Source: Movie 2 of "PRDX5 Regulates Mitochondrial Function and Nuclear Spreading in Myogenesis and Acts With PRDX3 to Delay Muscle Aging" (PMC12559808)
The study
The authors isolate primary myoblasts from mice with or without peroxiredoxin genes, induce them to differentiate into myotubes in culture, and examine mitochondria and nuclei.

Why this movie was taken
It compares live differentiation in two genotypes side by side. Left panel: WT; mt-GFP. Right panel: Prdx5-/-; mt-GFP (Prdx5 knockout). Green is GFP in the mitochondrial matrix, from a reporter mouse. Red is the actin cytoskeleton, labelled by transfecting a Lifeact-mCherry plasmid, so not every cell is red. The grey background appears to be transmitted light; no nuclear dye is mentioned for this movie. An arrow in the left panel marks the actin-labelled myotube. The time-lapse covers 22 h; the frame interval, the starting hour after induction and which of the authors' microscopes was used are not stated. Scale bars 20 µm.

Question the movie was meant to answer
How are nuclei and mitochondria positioned over time in differentiating cells with and without Prdx5?

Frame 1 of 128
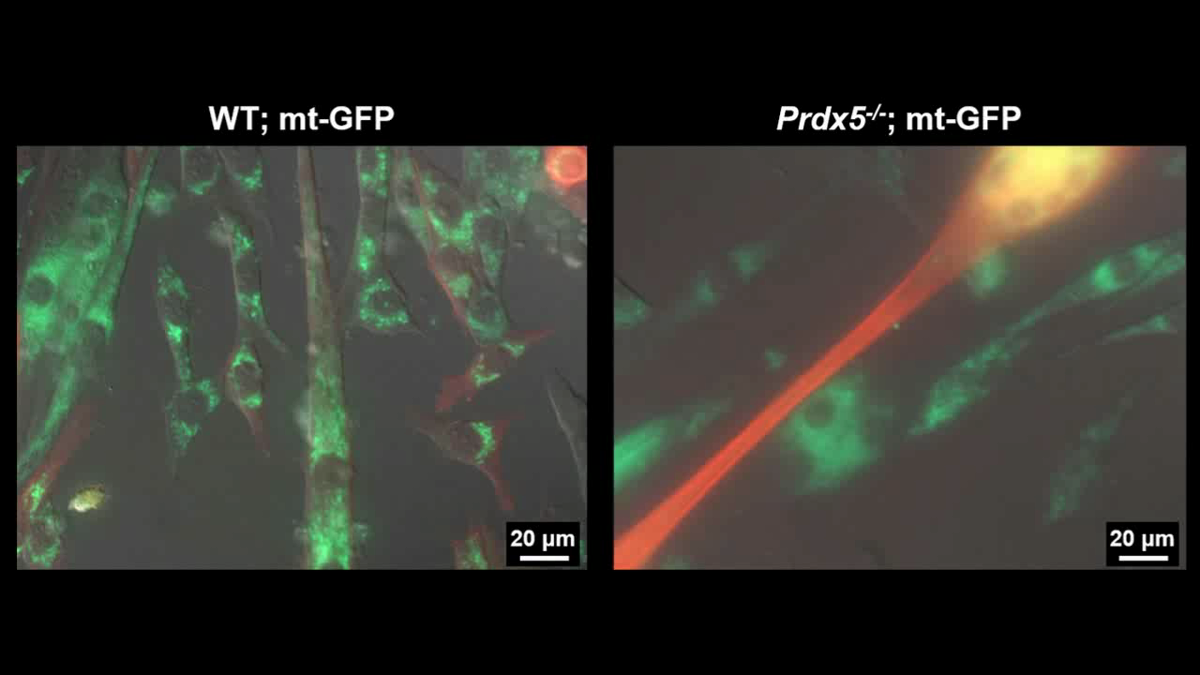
Skeletal muscle forms when mononucleated myoblasts leave the cell cycle, align and fuse into multinucleated myotubes. In other work, microtubule motors such as kinesin-1 and dynein then move and space the nuclei along the tube, while mitochondria spread on the same tracks, so that each stretch of cytoplasm has gene products and ATP nearby. PRDX5 breaks down peroxides and peroxynitrite, partly inside mitochondria; the comparison asks whether losing it disturbs where the two organelles settle.

Both cultures are already mid-differentiation, with single cells beside elongated myotubes. In WT, spindle-shaped cells, probably myoblasts or early myocytes, hold their mitochondria in bright clumps capping or ringing the nuclei, which appear as dark ovals because they exclude matrix GFP. The long WT myotube carries mitochondria along its shaft, more densely toward one end, around an apparent nucleus.

The Prdx5-/- myotube has a narrow, actin-rich shaft leading into a swollen end, where several rounded dark areas, probably nuclei, crowd together amid strong GFP. Mitochondria may be concentrated there too, but the thickness and blur of this end inflate its signal, and Lifeact intensity partly reflects plasmid uptake. One myotube at one moment cannot establish a genotype effect; whether its nuclei disperse is what to follow.

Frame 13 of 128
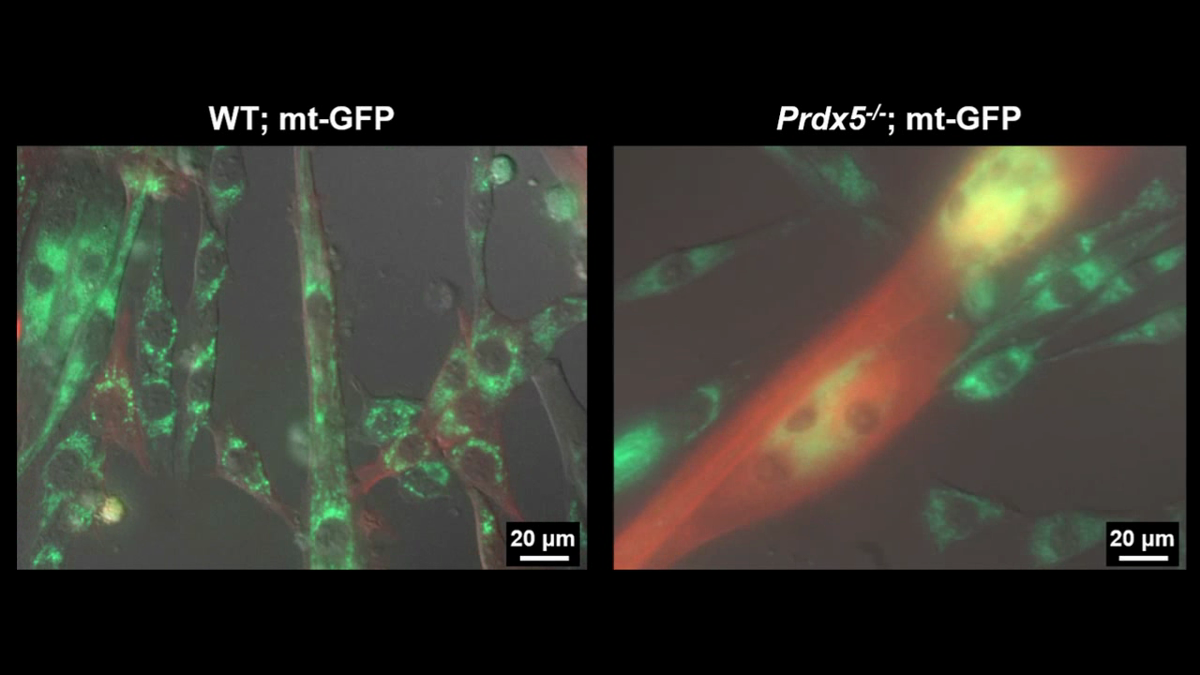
The Prdx5-/- myotube has most likely fused with the mononucleated cell beside its shaft. That cell had mt-GFP but no Lifeact. Now Lifeact fills a broad lobe in its place, joined to the shaft and holding GFP around at least two nuclei, as expected when membranes open and cytoplasm mixes. The change falls in a skip of probably about an hour between neighbouring images, so the opening itself and its speed were not seen. Overlap is less likely, since the label fills the lobe itself. The extra nucleus could come from the myotube or another partner. The shaft's weaker Lifeact fits dilution, though focus may contribute. So Prdx5 loss does not block fusion here.

The older nuclei remain crowded among dense mitochondria. Lifeact now continues beyond this swelling, so my "swollen end" is probably a bulge along the tube.

In the WT myotube, two well-separated nuclei are visible, with mitochondria gathered at their ends; the nuclei have probably moved, though which is which is uncertain. WT single cells have migrated and clustered, keeping mitochondria perinuclear.

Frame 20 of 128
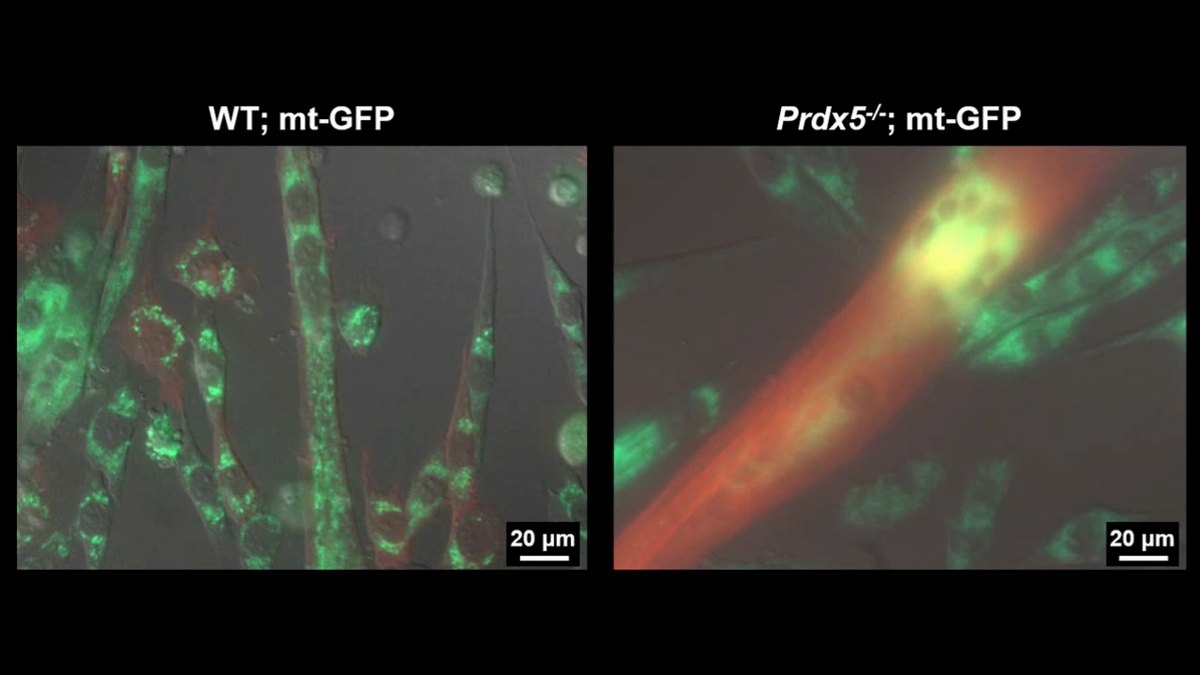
The Prdx5-/- myotube is absorbing the lobe it gained: the side bulge flattens until the outline is nearly straight, and GFP around the lobe nuclei stretches into a streak along the shaft. That continuity supports fusion, with cytoskeletal remodelling probably aligning the new contents with the tube axis. The older nuclei behave differently. Several dark ovals now form a loose rosette around a dense, presumably mitochondrial centre, and the whole cluster shifts roughly 25 µm down the shaft without opening, carried by motors, cytoplasmic flow or sliding of the tube. It moves onto a GFP-positive neck at its edge, which then becomes hard to separate from it; another cell may be fusing, but overlap would look the same.

In the WT myotube, three nuclei gather into a row. The lower nucleus climbs the tube behind its mitochondrial cap with another close behind it, and the gap to the nucleus ahead narrows from about 53 to 20 µm. Opposed microtubule motors drawing nuclei together would explain unequal movements like these better than sliding of the whole tube. Mitochondria pack between the gathered nuclei and remain spread as granules through the stretch left without them. So WT nuclei also gather at this stage, and gathering is not peculiar to the knockout.

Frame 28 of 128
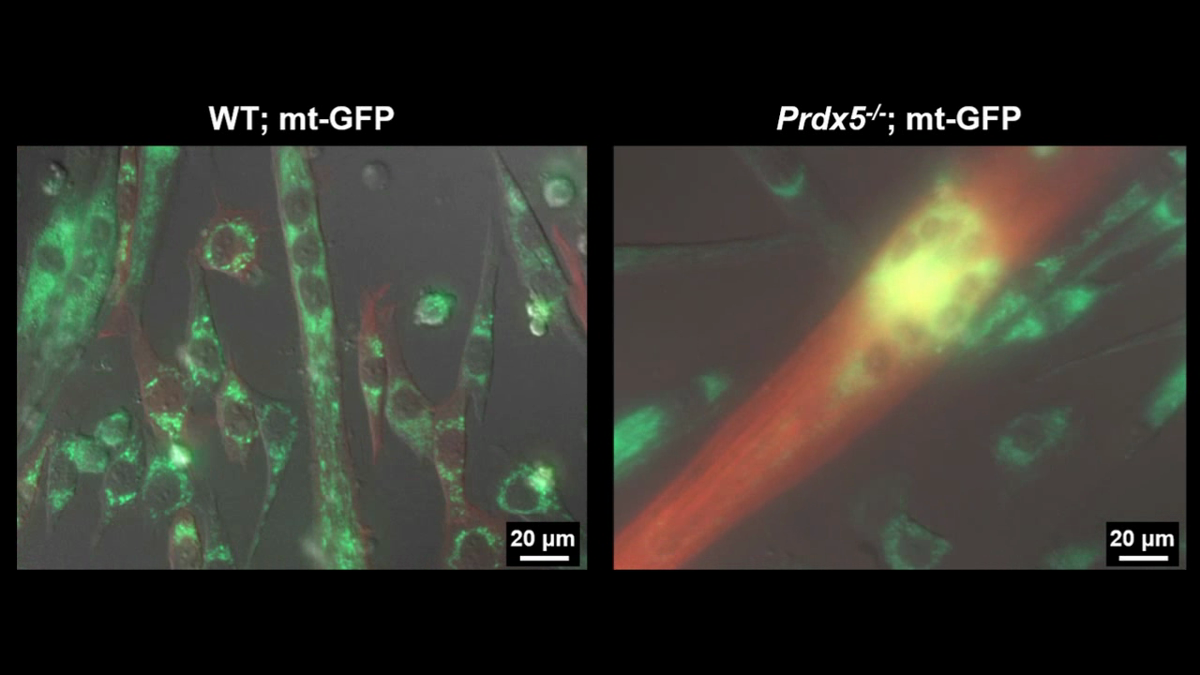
The Prdx5-/- myotube is moving its nuclei, but not spreading them. The two nuclei inherited with the fused lobe part ways: one travels toward the old cluster while the cluster shifts about 20 µm down the shaft to meet it, and the other moves away along the tube until it is barely visible. The GFP streak now ends as a tapered tail of the dense mass, so mitochondria probably travel with the incoming nucleus. In other work, dynein draws newly fused nuclei toward existing ones, a plausible cause here. Prdx5 loss therefore does not stop nuclear transport; the open question is whether later spreading fails.

In the WT myotube, the three gathered nuclei hold their places in single file, about 15 to 20 µm apart, with mitochondria packed between them and granules along the shaft beyond. Forces on neighbouring nuclei are probably balanced for now. The WT images advance in steps of several frames, so speeds should not be compared between genotypes.

A Lifeact-positive WT cell crawls away from a neighbouring myotube, trailing a long process, its mitochondria shifting to the opposite side of the nucleus.

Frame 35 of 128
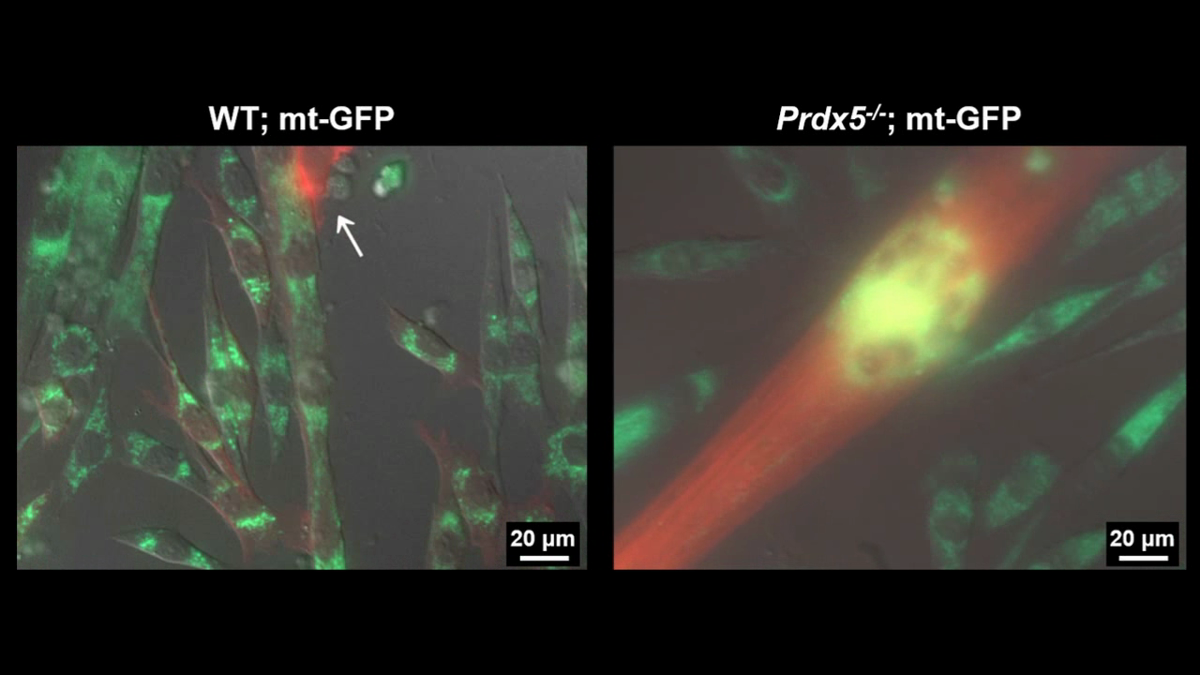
The Prdx5-/- myotube finishes gathering in the incoming nucleus. It slides up to the rosette and settles on its edge, and the tapered GFP tail draws in with it, leaving one compact group with nuclei ringed around a dense, presumably mitochondrial centre. The whole group also creeps down the shaft, so transport works while the nuclei stay together. This fits continued centration, probably dynein-driven, with no spreading yet. The slender cells beside the bulge align with it without gaining Lifeact, so none has evidently fused.

In the WT myotube, the nuclei advance down the tube and are more widely separated by the end, with mitochondria packed between them, although the jumps prevent tracking each one. Strong Lifeact appears abruptly at the tube's upper end. It could come from a fusing partner or an overlying cell; the label has not spread down the shaft, so mixing is unproven.

Two rounded WT cells flatten into a mirror-image pair, probably daughters of a recent division, suggesting some myoblasts are still cycling.

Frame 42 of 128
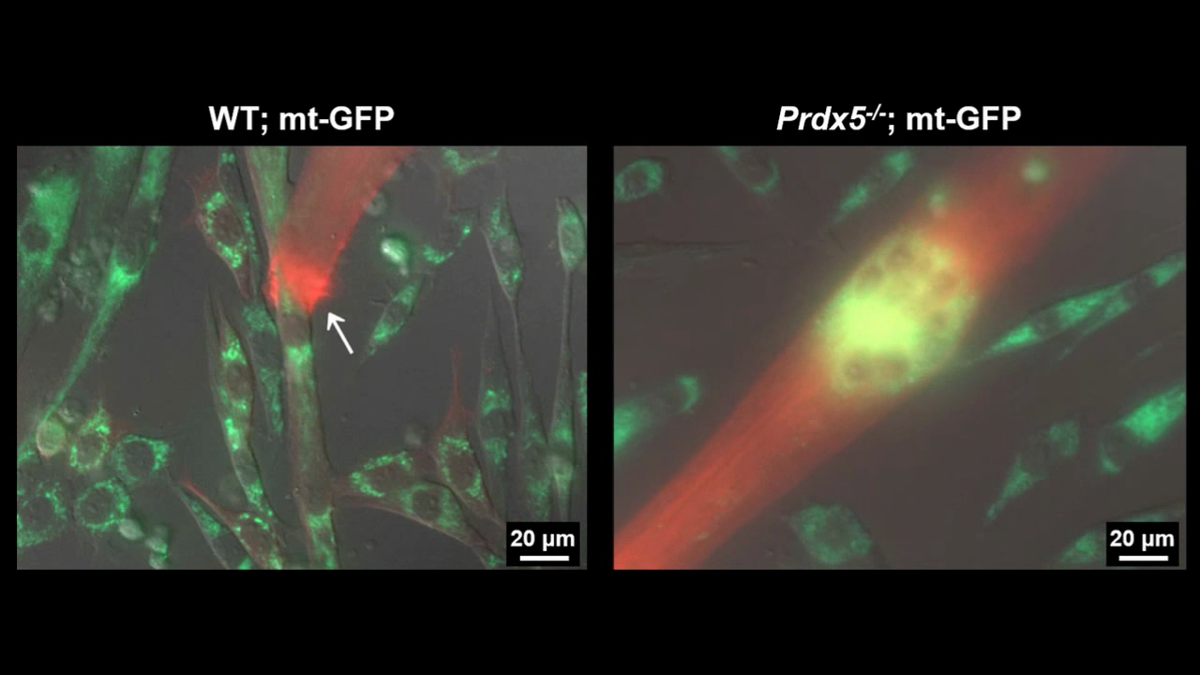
A second WT myotube, the actin-labelled one, is pushing its blunt end into view along the thinner mt-GFP myotube. This corrects my last note: the Lifeact belongs to this broad neighbour, not to the thin tube's own upper end. Lifeact concentrates at the advancing tip, which ends up straddling the thin shaft, probably an actin-rich front pulling the tube forward and possibly preparing to fuse. Little GFP is visible there, so mitochondria and nuclei probably lie farther back. The thin tube gains no Lifeact below the contact and keeps a nucleus there with mitochondria packed beyond it, so cytoplasm has not evidently mixed.

The Prdx5-/- myotube barely rearranges. At least five nuclei remain ringed around the dense centre, and the group creeps only slightly down the shaft, so spreading has not begun. A slender cell beside the bulge withdraws its tip and extends it back without gaining Lifeact, suggesting repeated probing rather than fusion.

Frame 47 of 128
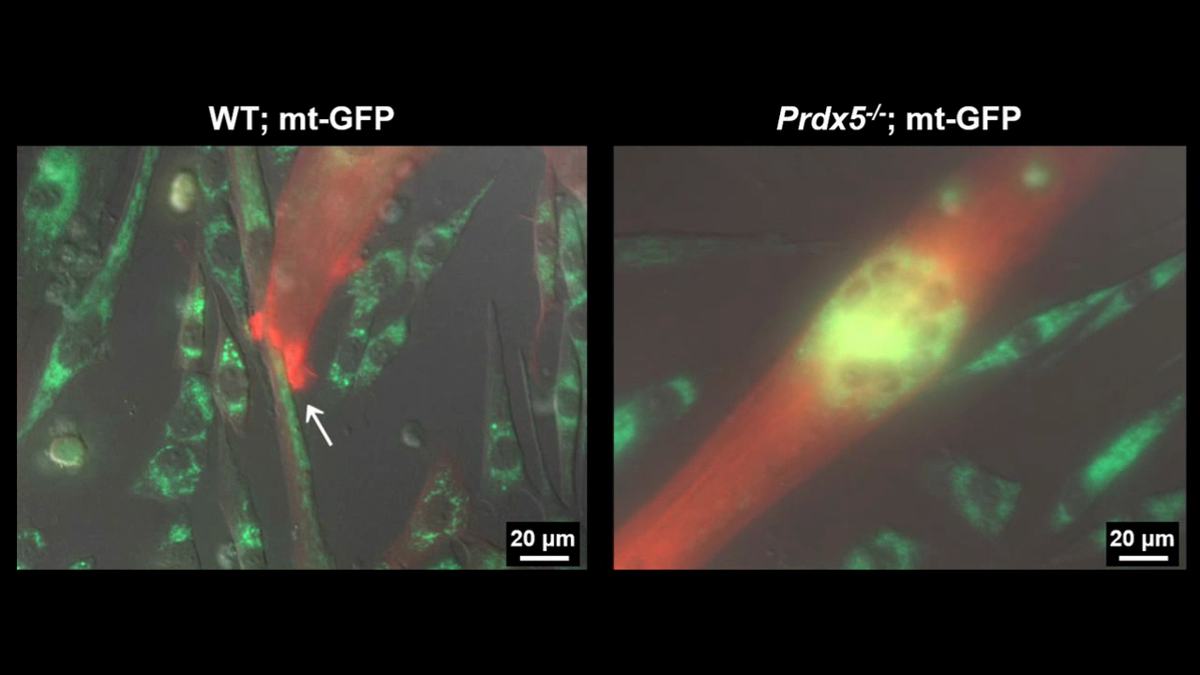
The actin-labelled WT myotube keeps driving its tip along the thin tube. Lifeact at the tip resolves into two knobs astride the shaft; the leading one moves ahead and sprouts fine protrusions. This looks like an actin-based front gripping its neighbour, with branched actin probably pushing the membrane. In other work, similar actin-rich protrusions help muscle cells fuse, but the thin tube keeps its own outline and gains no clear Lifeact, so guidance or adhesion explains this equally well. A new Lifeact patch forms on the broad tube's flank, where several mononucleated cells have gathered, perhaps marking another contact.

The nucleus just below the contact is no longer visible there, and GFP runs continuously along the narrowed shaft. An apparent nucleus now lies above the contact, but the jumps prevent matching them.

The Prdx5-/- nuclei stay ringed around the dense centre. The group's upper edge draws in slightly as it creeps down the shaft, so it is tightening rather than spreading.

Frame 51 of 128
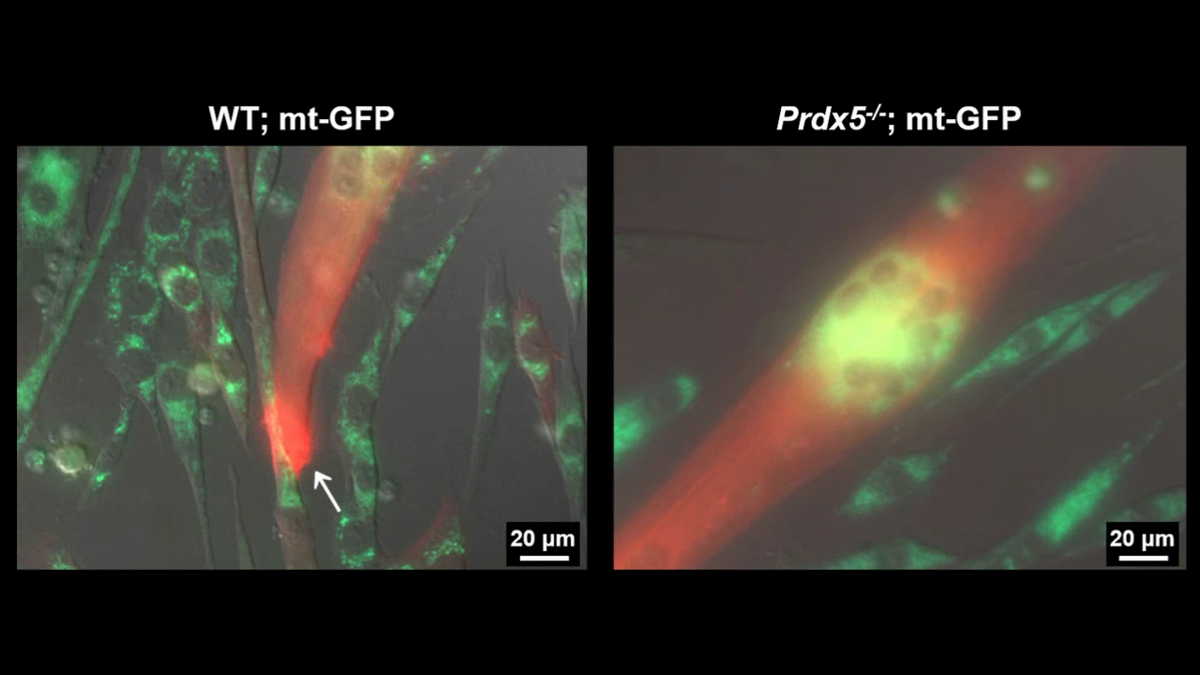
The actin-labelled WT myotube keeps advancing along its thin neighbour, and its own nuclei now follow: at least two enter view well behind the tip, close together and surrounded by mitochondria. This supports the earlier inference that its organelles lie in the rear while an actin-rich front leads. That front narrows to a finger, then broadens into a strongly Lifeact-positive cap, suggesting repeated extension and spreading. GFP within the cap follows the thin shaft's line, so overlap explains it as well as mixing. The thin tube has lost much of its GFP above the contact and holds a dense patch just beyond the tip, probably because its mitochondria moved forward or the tube slid. The flank Lifeact patch shrinks to a small protrusion without evident fusion there.

The Prdx5-/- nuclei remain ringed around the dense GFP centre, with no net spreading. Neighbouring mononucleated cells slide and elongate beside the bulge without gaining Lifeact, so surrounding cells stay motile while the cluster holds together.

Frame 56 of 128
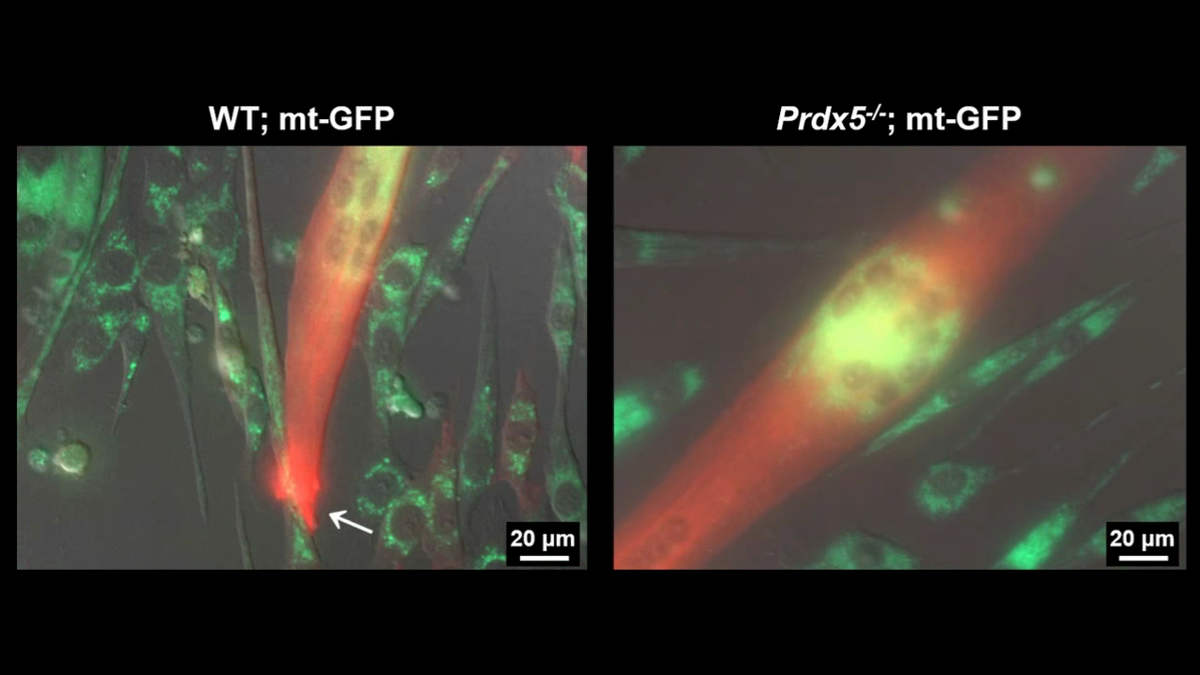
The actin-labelled WT myotube is extending by probe-and-fill. Its broad edge first draws back, leaving a slender Lifeact-positive process reaching ahead beside the thin tube; the cell body then refills that path and ends in a tapered, Lifeact-rich tip. Actin-driven protrusion followed by adhesion and contraction would explain this. While the edge is drawn back, the thin tube's GFP runs outside it along a separate outline, favouring overlap over cytoplasmic mixing.

Behind the tip, the broad tube's nuclei advance in a group of at least four, side by side or staggered, with dense GFP around and behind them. WT nuclei can therefore also travel clustered, so grouping alone does not distinguish the genotypes.

The Prdx5-/- rosette remains intact and almost stationary. One or two apparent nuclei become visible in the far lower shaft with little GFP around them, perhaps moving toward the cluster, so not every nucleus belongs to it. A slender GFP-positive cell reaches the bulge from the opposite side without evident fusion.

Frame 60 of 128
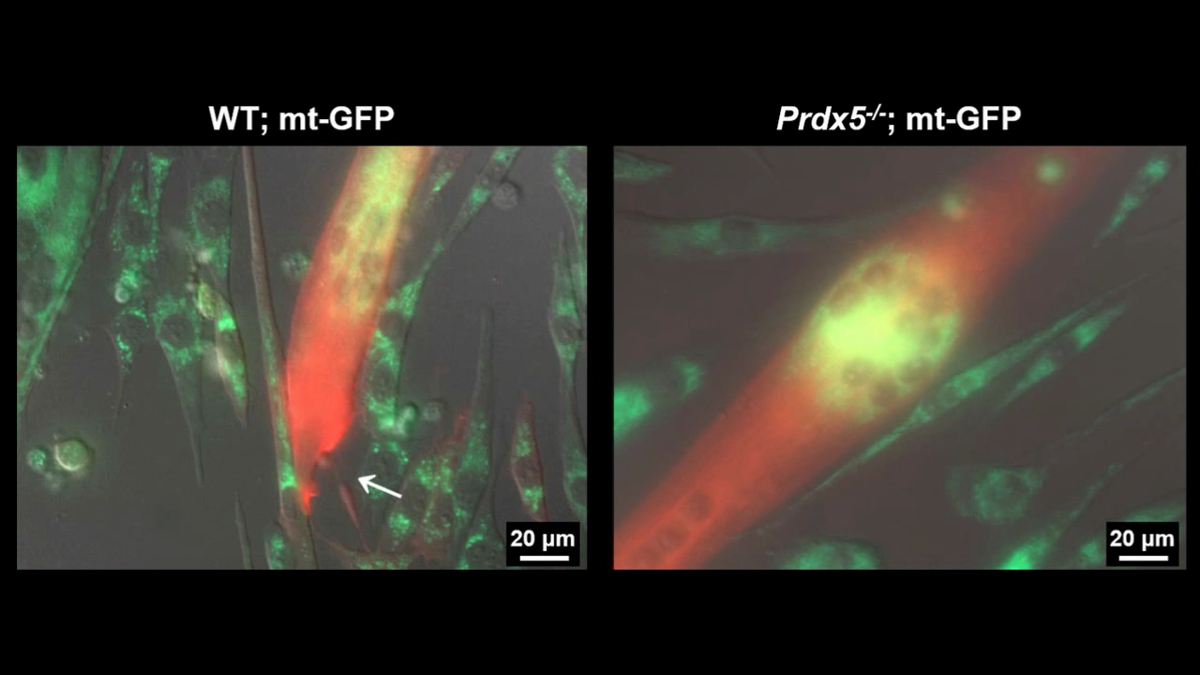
The actin-labelled WT myotube partly releases its grip. Its end draws back and rounds into a thick, Lifeact-rich bulb, tethered by a faint strand to a small bright foot on the thin tube. Actomyosin contraction against a lasting adhesion would explain this. The Lifeact knob on the thin tube's far side is gone, and that tube keeps a separate GFP-positive outline with no retained label, further favouring contact over fusion. A separate Lifeact-positive sliver ahead may be a retraction remnant or another cell's process.

Although the tip recoils, its nuclei keep advancing, and the group lengthens into a staggered column with mitochondria between and behind them. That could be early spreading, though more nuclei entering view contributes.

In the Prdx5-/- myotube, at least three nuclei now line up in the lower shaft, the leading one closer to the rosette and with little GFP around them. This strengthens the reading of movement toward the cluster, probably motor-driven. The rosette itself is unchanged, so the knockout is still gathering nuclei rather than spreading them.

